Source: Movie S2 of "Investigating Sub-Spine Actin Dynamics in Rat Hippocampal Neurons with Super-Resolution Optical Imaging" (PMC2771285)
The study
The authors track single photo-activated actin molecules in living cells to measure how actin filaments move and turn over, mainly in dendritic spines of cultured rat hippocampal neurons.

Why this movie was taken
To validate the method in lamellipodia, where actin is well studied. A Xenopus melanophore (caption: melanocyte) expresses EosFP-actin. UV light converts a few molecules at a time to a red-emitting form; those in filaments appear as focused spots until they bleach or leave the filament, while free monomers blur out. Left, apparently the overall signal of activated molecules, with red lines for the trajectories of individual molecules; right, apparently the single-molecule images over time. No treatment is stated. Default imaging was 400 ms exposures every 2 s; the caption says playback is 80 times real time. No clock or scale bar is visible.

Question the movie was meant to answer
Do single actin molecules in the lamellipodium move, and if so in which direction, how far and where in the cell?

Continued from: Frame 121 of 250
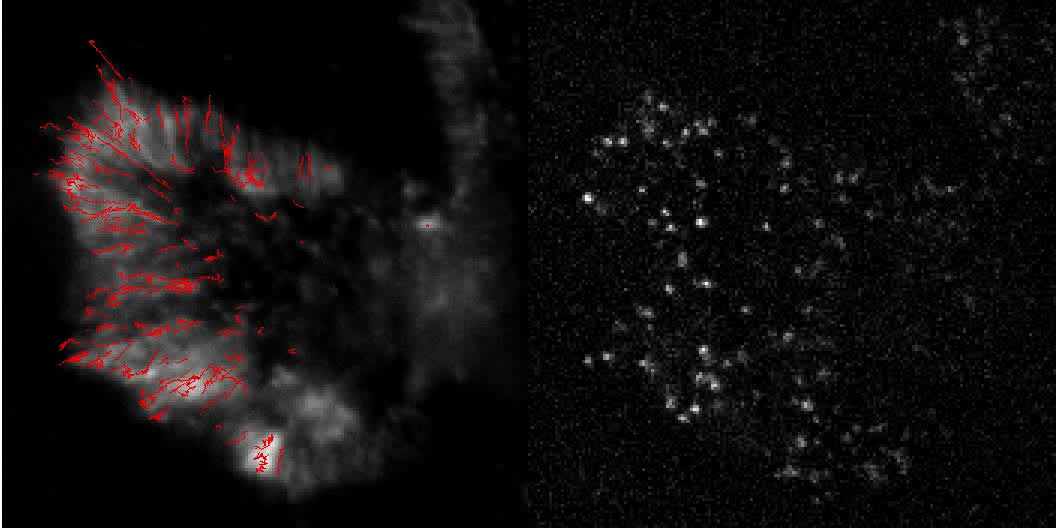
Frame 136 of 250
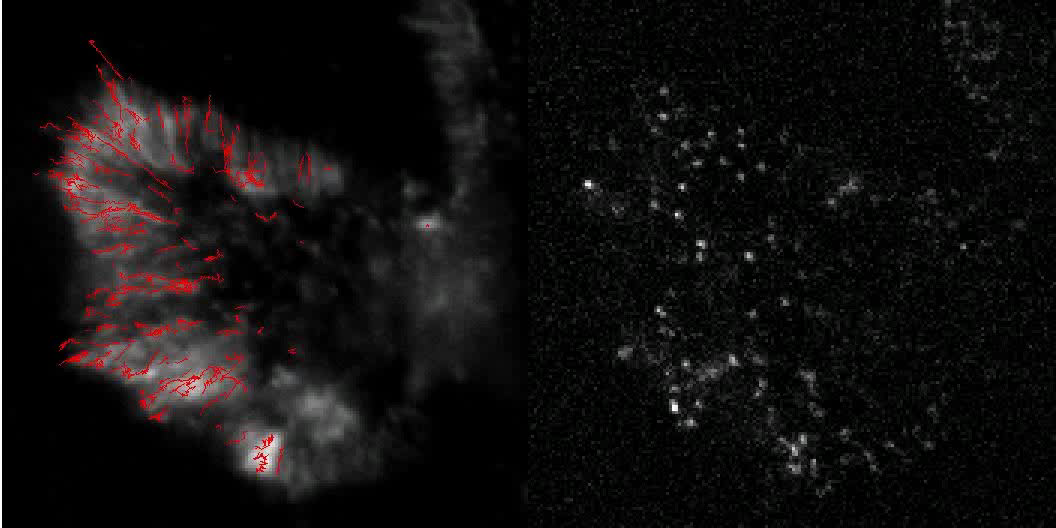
Actin flow continues at the margin but nearly stops at the inner end of the sheet. From frame 126 to 136 (about 20 s at the default rate), a deep EosFP-actin molecule just inside most of the tracks hardly advances, fading and rebrightening in place. It probably sits in slow, lamella-like or adhesion-held actin, though the late signal could come from a neighbouring molecule.

Farther out, the bright leftmost molecule moves inward until it is lost by frame 131, and two molecules behind the upper left rim shift inward together. The midway pair now advances at similar speeds until frame 126; its inner member then slows through frame 133, which still fits resistance deeper in.

The middle of the left margin, between the upper corner and the lower left tip, now holds almost no sharp spots, although molecules filled it at the start. Older filament actin has flowed away inward without being replaced at the edge, so either assembly there has failed or the margin has lifted or withdrawn. Two spots elsewhere vanish between frames 123 and 126 while nearby ones persist, favouring bleaching or filament release over defocus.

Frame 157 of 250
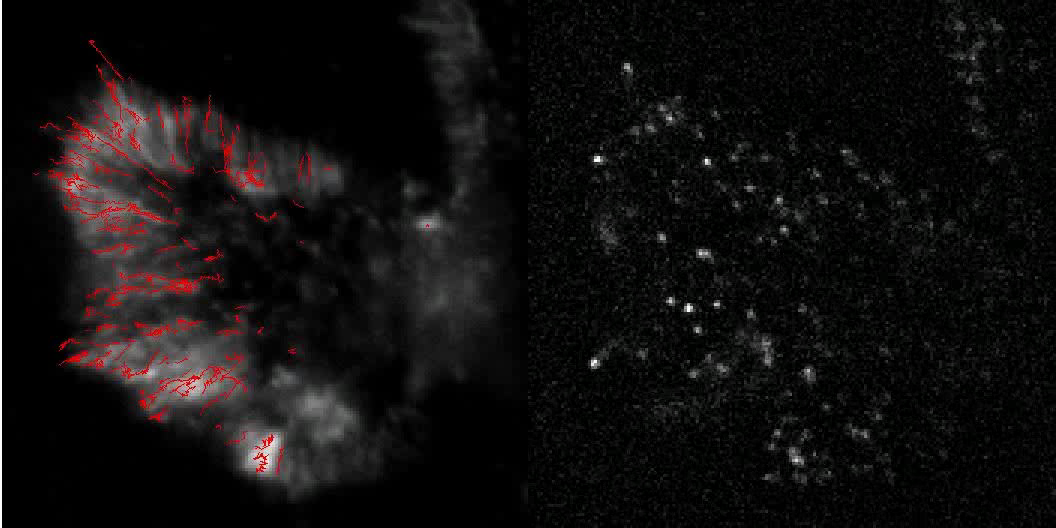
The lamellipodium is losing the middle of its left margin while inward flow continues on either side. Between the upper corner and the lower left tip, no sharp EosFP-actin spots appear near the old edge, and over its lower part even the haze has faded almost to the level outside the cell. The edge has probably begun to withdraw there; loss of labelled actin alone would be a weaker explanation, because neighbouring stretches of rim still show molecules.

From frame 136 to 153, a bright molecule at the leftmost rim above this gap advances by more than one and a half spot widths with no obvious jump. A neighbour along the rim, seen by frame 147, moves alongside it, which again fits linked filaments and continuous rather than stepwise flow. The bright molecule is gone by frame 157 while its surroundings still show spots, so bleaching or filament release is likely.

Deeper in, one molecule hardly moves until frame 143 before vanishing, supporting slow inner actin. In the lower patch, the brightest spot creeps inward by about one spot width as its neighbours reshuffle.

By frame 157, a molecule appears just beyond the upper corner, beside the old long track rather than on it. It could lie in another filopodial bundle or in the corner of the sheet.

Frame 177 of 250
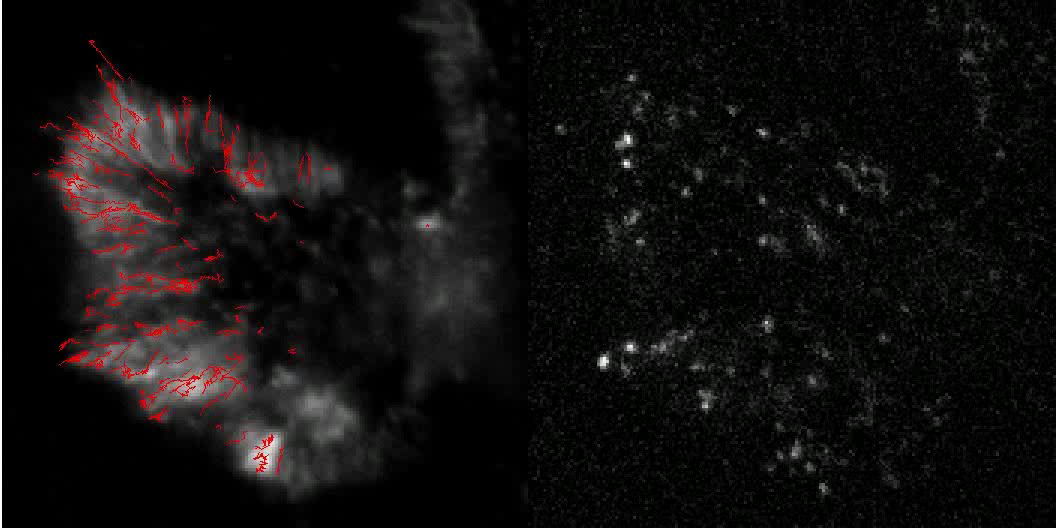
Retrograde flow continues, but at different speeds along the same margin. From frame 157 to 174 (about 34 s at the default rate), an EosFP-actin molecule at the upper part of the leftmost rim advances by more than one and a half spot widths. A second, visible beside it by frame 160, stays just ahead at similar spacing, as linked filaments would. The outer one is gone by frame 177, so the bright spot's apparent leap inward partly reflects loss of its partner.

At the lower left tip, a bright persistent molecule and another just inside it move less than half as far, although a fainter one nearby keeps up with the upper rim. The tip may be partly pinned by adhesions while the margin between it and the upper rim, still without sharp spots, falls back.

The molecule just beyond the upper corner creeps inward by about one spot width. Its path runs beside the old long track, about one spot width away, so it supports inward flow at the corner but not the survival of the earlier filopodial bundle.

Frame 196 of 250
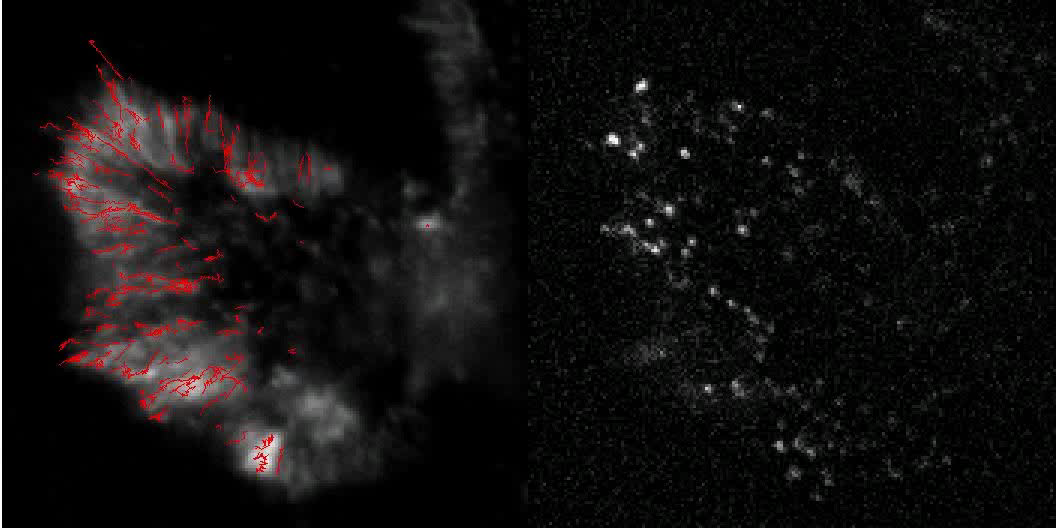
The cell starts to push its upper edge outward while actin inside the sheet keeps flowing the other way. From about frame 180, EosFP-actin molecules appear beyond the former upper margin, extending it by two to three spot widths, and those behind it still move inward. Outward advance against inward flow means that filament assembly at this membrane is probably outpacing retrograde flow.

At the lower left tip, the persistent molecule creeps inward by less than one spot width from frame 177 to 193 (about 32 s at the default rate). If it is the one described last time, its filament has stayed bound and moved slowly for over a minute. It is gone by frame 196, but the neighbouring signal also turns hazy, so bleaching, filament release and defocus are all possible.

Higher up the leftmost rim, a bright spot appears by frame 190 and edges slightly inward by frame 196. The upper corner molecule continues diagonally inward, so flow still follows the local edge.

Deeper in, an elongated cluster hardly shifts through frame 183, fitting slower actin there. At frame 196 an oblique row of spots appears mid-sheet, possibly a bundle, but it must persist to exclude chance alignment.

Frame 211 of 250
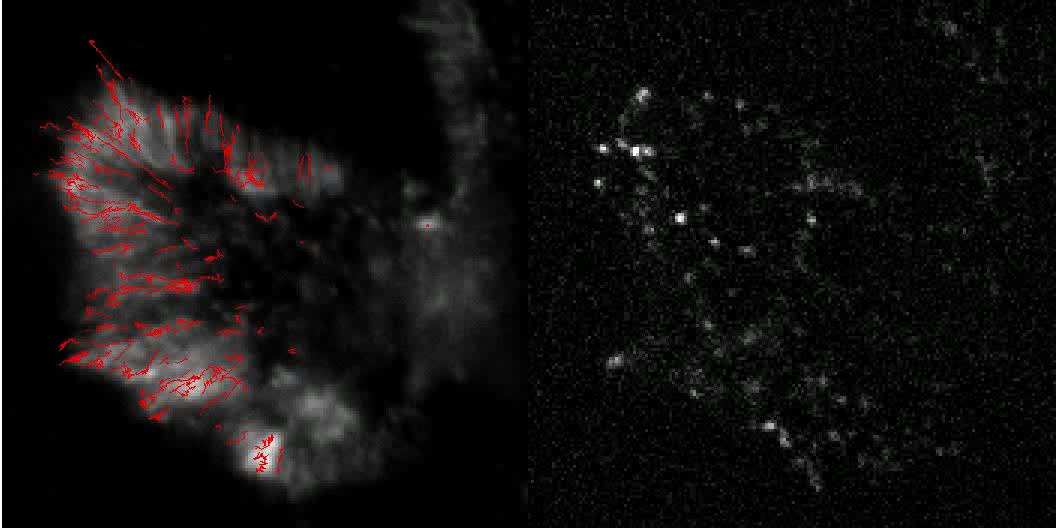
The lower flank gives way while the upper edge keeps advancing, so the cell is changing shape around its flowing actin. By about frame 205, the outer band of the lower flank falls to the signal level outside the cell, and the emptied middle of the left margin does the same, leaving the lower left tip projecting between two hollows. At the upper edge, molecules now lie about four spot widths beyond the earlier margin.

Flow brakes within the sheet again. From frame 203 to 211 (about 16 s at the default rate), a bright EosFP-actin molecule partway in moves diagonally inward by most of a spot width, while one ahead of it hardly moves, so the gap narrows. This second converging pair fits compression where fast outer actin meets the slow inner zone. A nearby molecule that moves farther inward is no deeper than the bright one, so it need not mean patchy resistance.

The upper corner molecule moves inward by less than a spot width from frame 196. At the leftmost rim, a spot appears outside older ones by frame 206. A lower left molecule barely moves before it is lost between frames 209 and 211, as if the tip were pinned.

The oblique row seen at frame 196 breaks up by frame 199, so a lasting bundle now looks unlikely.

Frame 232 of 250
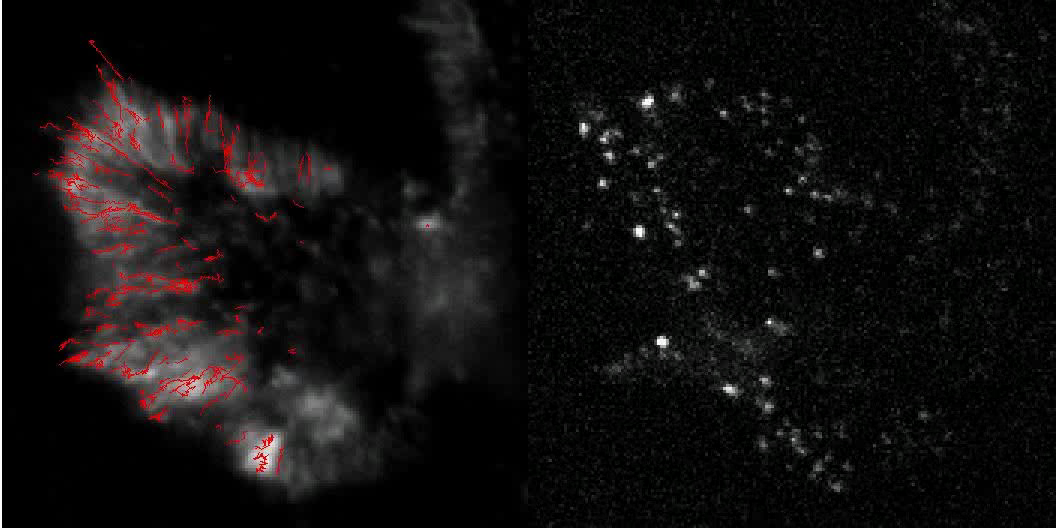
The lamellipodium has reshaped: its upper edge has advanced, its lower left sides have drawn in, and a narrow spike marks the former lower left tip. EosFP-actin molecules string along this spike in places, as in a retraction fibre or adhesion-held bundle left when an edge withdraws. Behind the advanced upper rim, molecules flow inward at the usual speed, so membrane assembly there must supply both flow and protrusion.

The recent compression does not last. Over about 42 s at the default rate, the bright molecule partway in and the one ahead advance equally from frame 211 to 218. The inner molecule then speeds up and moves about one spot width by frame 225, so its near-standstill was a pause rather than a fixed anchor.

At the leftmost rim, a spot appears by frame 215 outside older ones and moves inward by about a spot width by frame 232, if it is one molecule through its dimming. Two neighbours deeper in shift together from frame 225, as linked filaments would.

At the inner end of the upper band, a row of spots lying across the flow flickers and creeps only slowly inward. It could be a transverse bundle or actin held at the slow zone's border.

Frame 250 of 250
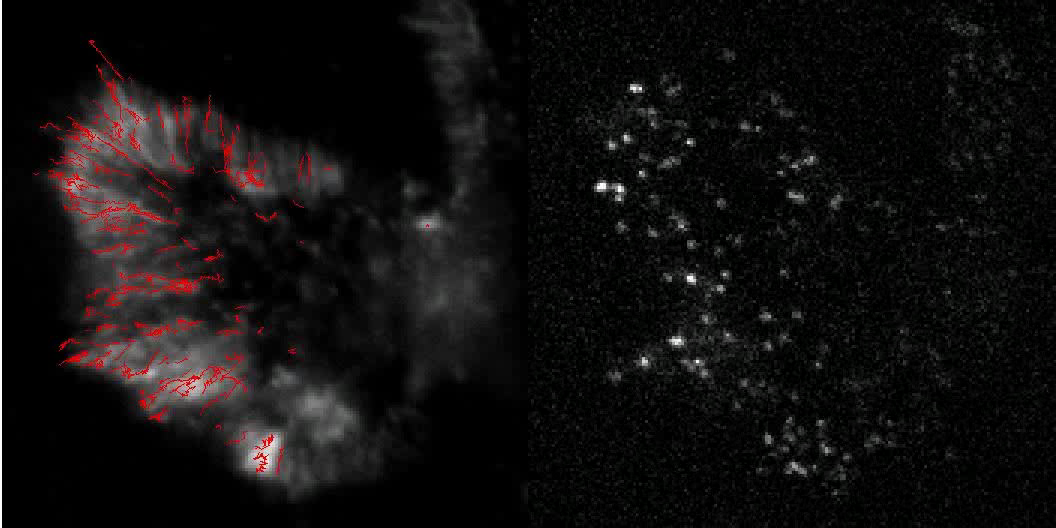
The lamellipodium ends the recording still drawing its actin inward, from an edge that is no longer where it began. From frame 232 to 247 (about 30 s at the default rate), a bright EosFP-actin molecule behind the leftmost rim moves almost straight inward by more than one spot width, then dims by frame 250. Another advances as far at the bottom of the hollow in the left margin, where signal has built up along the withdrawn edge. Flow therefore continues right up to the new edge, perhaps fed by renewed assembly there.

The lower left spike persists, its molecules strung in a line. One stays nearly in place until frame 241 and then disappears; the bright spot farther inward by frame 247 is probably another molecule. Adhesion at the spike could explain the slowness. A spot that appears at the leftmost rim by frame 241 has barely moved.

The row inside the upper band loses its alignment by frame 238, weakening the transverse-bundle suggestion.

Taken together, single actin molecules do move, inward from the nearest edge, at a similar pace across a broad outer zone and much more slowly near the cell centre. Spot loss alone cannot separate filament turnover from bleaching.

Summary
The lamellipodium draws its actin inward throughout the recording, while its outline is reshaped. In other cells, barbed-end assembly pushes filaments back from the membrane, myosin helps pull them, and disassembly recycles monomers. This movie shows the movement, not those causes. An EosFP-actin molecule stays a sharp spot while filament-bound, so it reports network motion.

Times assume 2 s per frame, about 8 minutes in total. Shared inward motion is present from the first frames at the left and lower margins, though each step is small; a slight image shift hides it at the upper edge at first. From frame 15 to the end, flow runs inward from all margins, its direction turning with the edge, at a nearly constant pace. It is about equally fast across a broad outer zone, then falls to about a quarter or less near the cell centre. The dense lower patch moves at about half the marginal speed.

The outline does not hold. The middle of the left margin loses its sharp spots, almost completely by frame 111, and then its haze. By about frame 205 it and the lower flank have withdrawn, leaving a spike at the lower left tip. From about frame 180 to 210 the upper edge advances by roughly four spot widths, against the inward flow behind it.

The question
Yes, single actin molecules move, inward from the nearest edge. In the outer zone they travel about one spot width every 20 s. Molecules followed for at least 24 s typically cover one to two spot widths, and the longest tracks, lasting two to three minutes, cover five to nine, if each is one molecule. Motion is found at the left, upper and lower margins and in the sheet behind them; near the cell centre it is slight (frames 42-51, 126-136). The clearest evidence is frames 24-61 (shared motion, direction following the edge), 136-153 (one rim molecule) and 232-247.

The movie answers direction and location clearly but distance only partly. There is no scale bar; if the spots are diffraction-limited, about 0.25-0.3 micrometres wide, the outer flow is roughly 0.8 micrometres per minute. That would lie at the slow end of the 0.5-7 micrometres per minute reported for lamellipodia of other cells (PMC2535565). Bleaching or release also cuts tracks short.

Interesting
1. The cell protrudes on one side and withdraws on another while inward flow speed in the outer zone hardly changes (frames 177-232). Edge position may therefore be set by local assembly and adhesion more than by flow speed. Fairly sure of the shape change, less of the cause. Test: image the membrane and Arp2/3 or VASP with actin, and measure assembly at each edge.

2. Fast outer actin meets slow inner actin over a fairly short distance, and molecules there sometimes close on those ahead (frames 110-121 and 203-211). In other cells, new adhesions trigger such a change from fast to slow flow (PMC2535565). Moderately sure of the speed change; the two pairs could lie in separate filament layers. Test: map flow with paxillin, then alter adhesion or inhibit myosin.

3. A spot beyond the upper corner travels inward along one line for over 100 s (frames 5-57), with a second molecule ahead on nearly the same line, suggesting a filopodial bundle. A later molecule at that corner (frames 155-208) follows a different path beside it, so the bundle's persistence is unproven. Moderately sure. Test: image fascin and the membrane alongside actin.

